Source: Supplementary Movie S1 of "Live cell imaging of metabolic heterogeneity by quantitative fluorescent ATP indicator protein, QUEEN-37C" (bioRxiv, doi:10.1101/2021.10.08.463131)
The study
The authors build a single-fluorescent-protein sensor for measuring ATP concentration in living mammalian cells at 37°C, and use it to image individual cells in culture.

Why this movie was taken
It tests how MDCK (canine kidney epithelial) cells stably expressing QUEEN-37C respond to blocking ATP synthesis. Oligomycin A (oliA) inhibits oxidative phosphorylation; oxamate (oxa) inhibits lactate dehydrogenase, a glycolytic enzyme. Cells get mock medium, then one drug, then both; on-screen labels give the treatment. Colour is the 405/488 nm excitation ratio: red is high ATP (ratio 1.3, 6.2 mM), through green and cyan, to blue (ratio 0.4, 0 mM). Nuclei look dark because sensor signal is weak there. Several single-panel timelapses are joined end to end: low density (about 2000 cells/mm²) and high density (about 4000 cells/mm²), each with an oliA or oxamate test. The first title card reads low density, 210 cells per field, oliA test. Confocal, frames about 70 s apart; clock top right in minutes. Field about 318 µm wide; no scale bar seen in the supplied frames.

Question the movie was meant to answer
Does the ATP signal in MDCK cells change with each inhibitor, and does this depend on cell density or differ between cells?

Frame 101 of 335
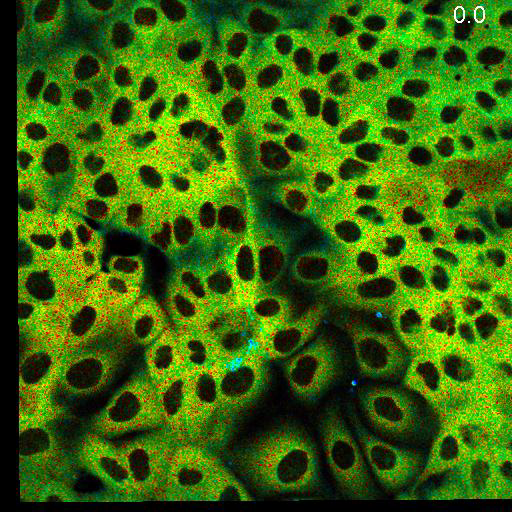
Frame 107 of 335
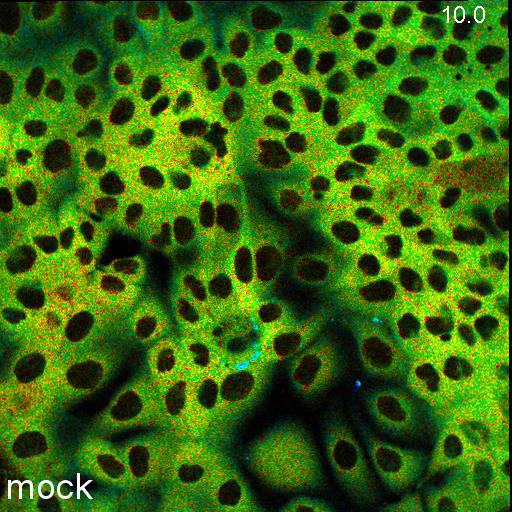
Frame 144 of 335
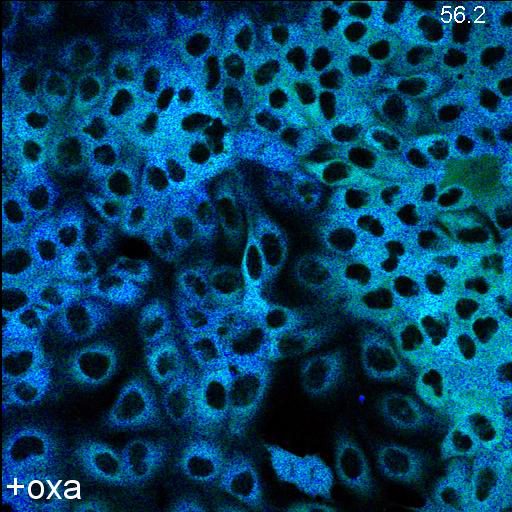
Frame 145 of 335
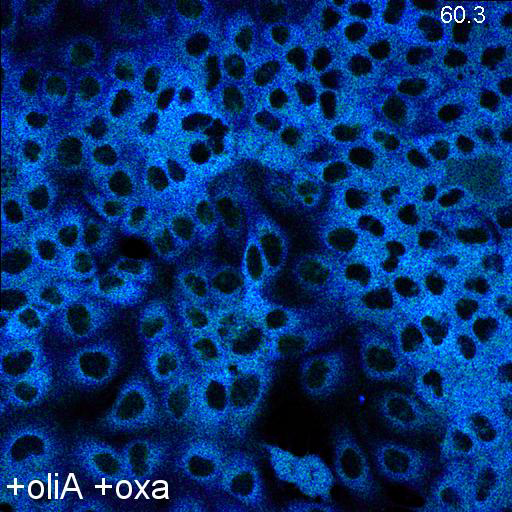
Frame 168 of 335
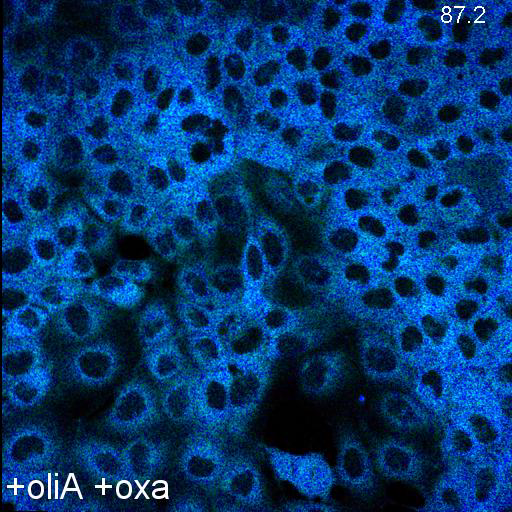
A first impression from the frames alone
Chromosomes separate as ATP crashes, then the cell freezes without cleaving. Seen (earlier notes plus sheets): the cell loses its nuclear outline and rounds during mock. Its chromosome plate splits as the ratio falls to about 0.46. The two plates then hold about 12 to 13 µm apart with only a shallow waist, and no nuclei re-form for more than 50 min. Inference: anaphase separation can begin or finish on very little ATP, while furrowing, late elongation and nuclear re-formation need more.

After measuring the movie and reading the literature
Dividing cell stalls mid-split when ATP collapses
One kidney cell, caught around the start of pulling its chromosomes apart as a drug drained its ATP, moved them about 3 micrometres further and then stayed stuck for nearly 50 minutes without pinching in two.

What cannot be tested comes first. The moment this cell's chromosomes split was not recorded, no second cell was caught at that stage, and nothing was washed out, so cause and timing are inferred.

One cell at the edge of the gap in the low-density oxamate panel entered mitosis in mock. Its nucleus vanished between 4.7 and 10 min, and a single plate was still present at 29.8 min at ratio 1.02. After the medium change, 4.2 min later, the ratio was 0.48 and two plates lay 9 µm apart. They crept to about 12.3 µm in 5 min, then stayed at 12-13 µm to the end at 87 min. The cell lengthened slightly, showed a shallow waist that smoothed out, and did not cleave.

The first reader inferred that anaphase can begin or finish on very little ATP. A beginning is not shown, and 0 of 5 pre-anaphase cells began anaphase at about 0.4, including one in the same field for 53 min. Only three of the five have clear plates, and two were already slow before ATP fell. Some continuation at low ratio is shown, in one cell.

The reader also inferred that furrowing needs more ATP. This fits: 1 of 1 metaphase cell at ratio 0.68-0.82 in oxamate cleaved in about 5 min. It is a single cell in a denser sheet. The claim about nuclei is weaker. Cells that had divided in mock enlarged their nuclei in oxamate at 0.67-0.87, yet two cleaved cells in oligomycin at about 1.0 had weak or no dark nuclei after about 15 min. Missing nuclei are therefore not specific to low ATP here, and I dropped my own earlier suggestion of a separate nuclear threshold.

The paper does not discuss division under low ATP. Fig 4A shows this field with the cell unmarked, and Fig 5 shows other snapshots. Supplementary legends concern pH, cell area and density; their images could not be shown. S2 and S3 sample every 20 min and cannot test it.

The idea is old. In permeabilized vertebrate cells spindle elongation needs ATP and chromosome-to-pole movement does not (review PMC5192431); oxygen-starved worm embryos accumulate in metaphase, with no anaphase (PMC1343549). The review's half-maximal 0.1-0.2 mM MgATP lies below the 0.5-1 mM plotted for the lowest cells here, which counts against a simple ATP threshold. What remains new is one live example with the ATP ratio read in the same cell.

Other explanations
1. Anaphase begun wholly after the collapse: about 12%. The gap cannot exclude it. Against: 0 of 5 pre-anaphase cells began at the same ratio, and 9 µm within 4.2 min needs fast movement for most of the gap (inference).
2. Acidification: paper gives pH above 7.0 with one drug, about 6.7 with both. The stall starts before oligomycin. About 7%; not measured in this cell.
3. Oxamate or lactate effect apart from ATP: one cell dividing in oxamate argues against it, but that panel is denser and n = 1. About 6%.
4. Chance slow division or light damage: mock cells divide, but some nuclei return slowly even at normal ratio. About 5%; a 48 min standstill of split plates was not seen elsewhere.
5. Focus artefact or dying cell: plates persist in all time blocks, cell stays bright. Under 3%.

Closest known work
Nearest, opened at its ATP passages: PMC5192431, a review stating, from Cande 1982, that anaphase B in permeabilized vertebrate cells, unlike anaphase A, needs ATP hydrolysis, half-maximal at about 100-200 µM MgATP. Same: some separation with little ATP, elongation limited. Differs: live cell with ATP sensor, no pole marker. Cande 1982 itself was not opened. Left as new: one live example with the ratio read in the same cell.
PMC1343549 (opened): C. elegans embryos in anoxia, metaphase 36% against 20%, anaphase 0%. Matches the held plates; it has no stalled anaphase, which differs from our cell, and no ATP readout.
PMC7536222 (opened): oligomycin hardly affects mitosis in L1210 cells; no severe ATP loss.
PMC5372008 (opened at ATP passages): depolymerising microtubules can move loads without ATP-powered motors.
Abstracts only: PMC8098747, PMC1853238. Older metabolic-inhibitor studies of live mitosis are recalled, not tested; they are not in the open set searched. No live sensor-measured mid-anaphase stall found.

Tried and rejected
Split seen as ATP falls: rejected, unrecorded gap. Immediate freeze: rejected. My earlier idea that nuclear rebuilding needs more ATP than cleavage: rejected. Cells that divided in mock enlarged nuclei in oxamate at 0.67-0.87, cleaved cells at ratio about 1.0 in oligomycin rebuilt them poorly, and the oxamate-divided daughters' dark bars were already growing during oxamate (dark area 2 to 38 px above, 0 to 28 px below). The dark-area counts include neighbours in some boxes, so they were used with the images only. Outline at frame 125 merged with neighbours and was discarded. The second dip in single-plate frames is meaningless. Cell at (475,170) is unchanged throughout; cell at (460,375) has no resolved plate and was not counted.

